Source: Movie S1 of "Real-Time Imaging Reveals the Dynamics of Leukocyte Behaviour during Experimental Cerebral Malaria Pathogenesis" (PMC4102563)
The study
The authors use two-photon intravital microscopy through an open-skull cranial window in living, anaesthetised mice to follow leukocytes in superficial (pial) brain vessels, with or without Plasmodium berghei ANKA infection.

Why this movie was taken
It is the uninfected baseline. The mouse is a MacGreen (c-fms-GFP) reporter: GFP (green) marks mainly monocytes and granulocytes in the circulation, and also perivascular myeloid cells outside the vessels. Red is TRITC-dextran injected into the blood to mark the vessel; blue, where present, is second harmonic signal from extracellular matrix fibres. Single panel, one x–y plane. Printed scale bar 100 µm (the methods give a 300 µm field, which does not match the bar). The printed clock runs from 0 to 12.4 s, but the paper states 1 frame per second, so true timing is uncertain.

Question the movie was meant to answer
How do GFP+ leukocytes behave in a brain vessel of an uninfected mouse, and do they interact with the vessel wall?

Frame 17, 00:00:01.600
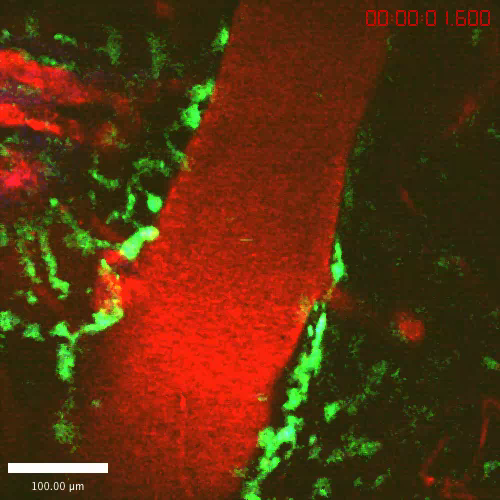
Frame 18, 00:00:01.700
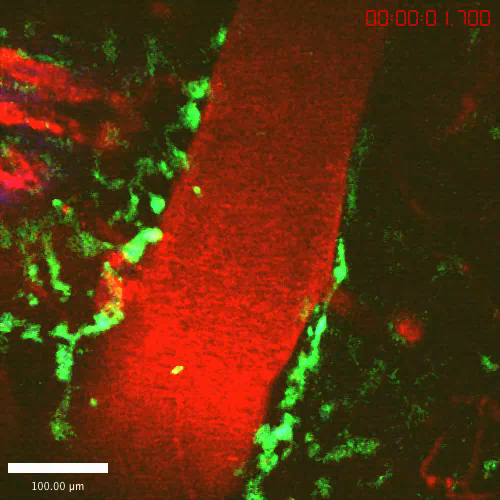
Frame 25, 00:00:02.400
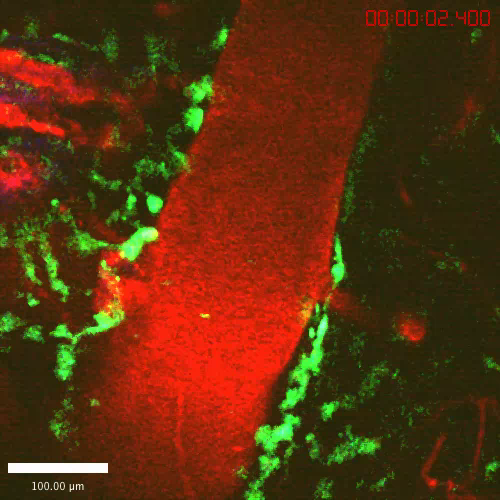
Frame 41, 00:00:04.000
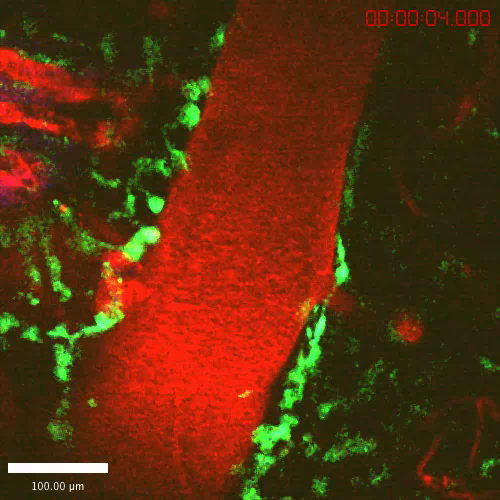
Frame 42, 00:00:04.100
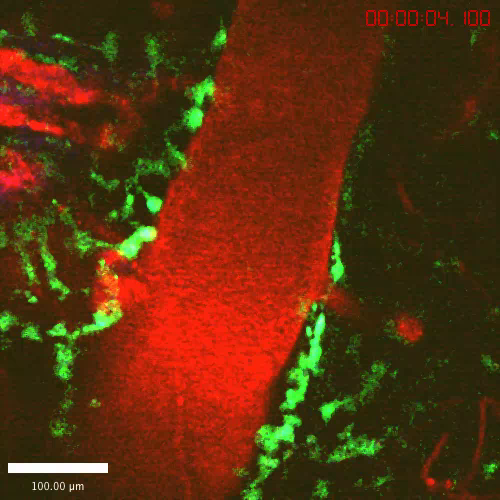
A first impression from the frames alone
Fuller, compact GFP+ leukocytes recur around one side-branch mouth. Within the single unique pass, compact GFP+ bodies lie on, beside or just above the side-branch patch at clocks 1.2, 2.3, 3.1, 3.8, 4.8 and 6.0, each for one time point. Many mid-lumen passers are thin slivers instead. Repeated sightings at one small place suggest the branch mouth is special. A dim dextran band runs from it to a round dextran profile, probably a vessel turning in depth. If the branch is a venular tributary, it may feed leukocytes slowly along this wall (inference). Other options are a low-shear pocket at the junction, or brief contacts near a myeloid cell there. Clock 7.4, 8.5, 10.0 and similar views are replays and add nothing. A few compact cells also occur elsewhere (1.7), so the enrichment is not proven.

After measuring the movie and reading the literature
Branch-mouth cell cluster is no more than chance
In one healthy mouse brain vessel, 6 of the 19 rounder white blood cells seen near its walls lay beside a side branch, a clump that chance placement matches about one time in five, and rounder cells are commoner near the walls than in the middle.

What cannot be tested comes first. There is one uninfected brain movie, one unique 62-frame pass, no line scan, and no printed scan direction. Flow in the side branch cannot be measured.

Within that pass, six GFP+ bodies named by the reader are real, each in a single frame. Five are compact; frame 61 is a sliver. The detector adds one compact cell, at frame 30. Only three touch or flank the mouth.

Is the mouth special? Six of 19 compact near-wall cells lie in its 80-row window. Had the site been chosen beforehand, p would be 0.006; but it was chosen because cells were seen there. Letting the window fall anywhere on the two walls gives p=0.20, and 0.19 to 0.73 across size cut-offs; the left wall has clumps of similar size. Mouth cells are slightly taller than other near-wall cells (p=0.04) and more often compact (6/8 against 13/36, p=0.06), which favours the reader but carries the same selection. So enrichment is neither shown nor excluded.

Fuller cells belong to the walls in general: 19 of 44 near-wall sightings are compact against 2 of 29 central ones, and height falls with wall distance (n=73, rho -0.44), also in the right half without the mouth cells (n=28, rho -0.49), but not significantly in the left half (p=0.16). The cause is untested. Published work shows that scanning against flow shrinks apparent red-cell size, and S11 shows a similar trend in width, not height. Against a simple "round means slow" reading, only 2 of 13 cells that should have stayed in view have any next-frame candidate, and cell tilt gives no direction. These cells are probably passing, not rolling slowly, or they leave the plane.

Does the branch feed the wall? Authors outline it and draw main flow upward. Compact cells on that wall are 0 of 4 downstream and 4 of 7 upstream (p=0.19), a hint against feeding that four cells cannot settle; detection there was adequate. S11 has a side branch drawn as inflow in Fig. 5A. It carries wider cells than its main vessel, which favours feeding, but 0 of 10 sightings downstream along that wall are compact, with one compact cell at the mouth. S2 and S12 show compact cells spread along the vessel by eye.

The paper plots none of this. Margination at expansions is already in print, and joining vessels have been discussed. The finding stays a small, chance-compatible cluster in one vessel.

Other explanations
1. Branch mouth truly enriched, by tributary feed (about 10%). For: uncorrected p=0.006; mouth cells slightly taller (p=0.04); the branch is outlined in Fig. 2D, veins are defined by inflow, and S11's branch, drawn as inflow in Fig. 5A, carries wider cells than its main vessel (6 against 4 px, p=9e-6). Against: scan p=0.20; 0 of 4 compact downstream and 4 of 7 upstream (p=0.19, weak); in S11 0 of 10 compact downstream of the drawn tributary. Main-movie stem showed no passing cell I could tell from flicker: 9 small detections, 3 of them at the fixed myeloid cell near (282,341); but the stem is dim, so this is weak. Branch flow direction in the main movie is untested.
2. Low-shear pocket at the junction (about 10%). Same support as rival 1 without needing inflow; the lack of cells remaining in the next frame speaks against stalling. Untested for speed.
3. Brief contacts near a myeloid cell (about 4%). For: f39 lies on the static patch. Against: one frame each.
4. Drift or patch flicker (about 1%, f39 at most): lateral shift up to 2.7 px, the patch reaches 89 at f39 and 53-71 otherwise.
5. For the fuller shape: focus, cell type or larger cells at the wall. Not excluded; area also falls with wall distance.

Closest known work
PMC6610068 (opened, passages), nearest for shape: apparent red-cell size in two-photon scans depends on scan and cell velocity. Differs: line scans of red cells.
PMC6008471 (opened, passages), nearest for the branch idea: wall-associated adhesion peaks just after an expansion, and entering cells from a joining capillary are predicted to be affected along the venule wall. Differs: in vitro adhesion.
PMC2740820 (opened, passages): white cells marginate downstream of expansions in microchannels; its reference list has Bagge and Karlsson 1980 on margination through small venular junctions (title only seen).
PMC4208634 (opened, passages): margination in straight channels; effect of bifurcation and confluence left open.
Left as new: nothing established; only an unproven cluster of 6 of 19 cells in one uninfected vessel.

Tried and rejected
My first draft over-weighted the raster account and quoted speeds (0.6-0.7 mm/s); withdrawn because next-frame partners are missing (2 of 13) and scan direction is unknown. It also used a duplicated f48 body (found) and called mouth shapes no different; corrected height p is 0.04. Texture autocorrelation and cell tilt gave no consistent direction. Loose frame-to-frame pairing: 8 lag-1 pairs of mixed direction. First detection masked f39 as noisy pixels; restored. Repeated flicker at fixed myeloid cells was dropped. The f48 body, 19x9 px, may be two cells. The downstream argument is too small to count as refutation (0/4 against 4/7, p=0.19).

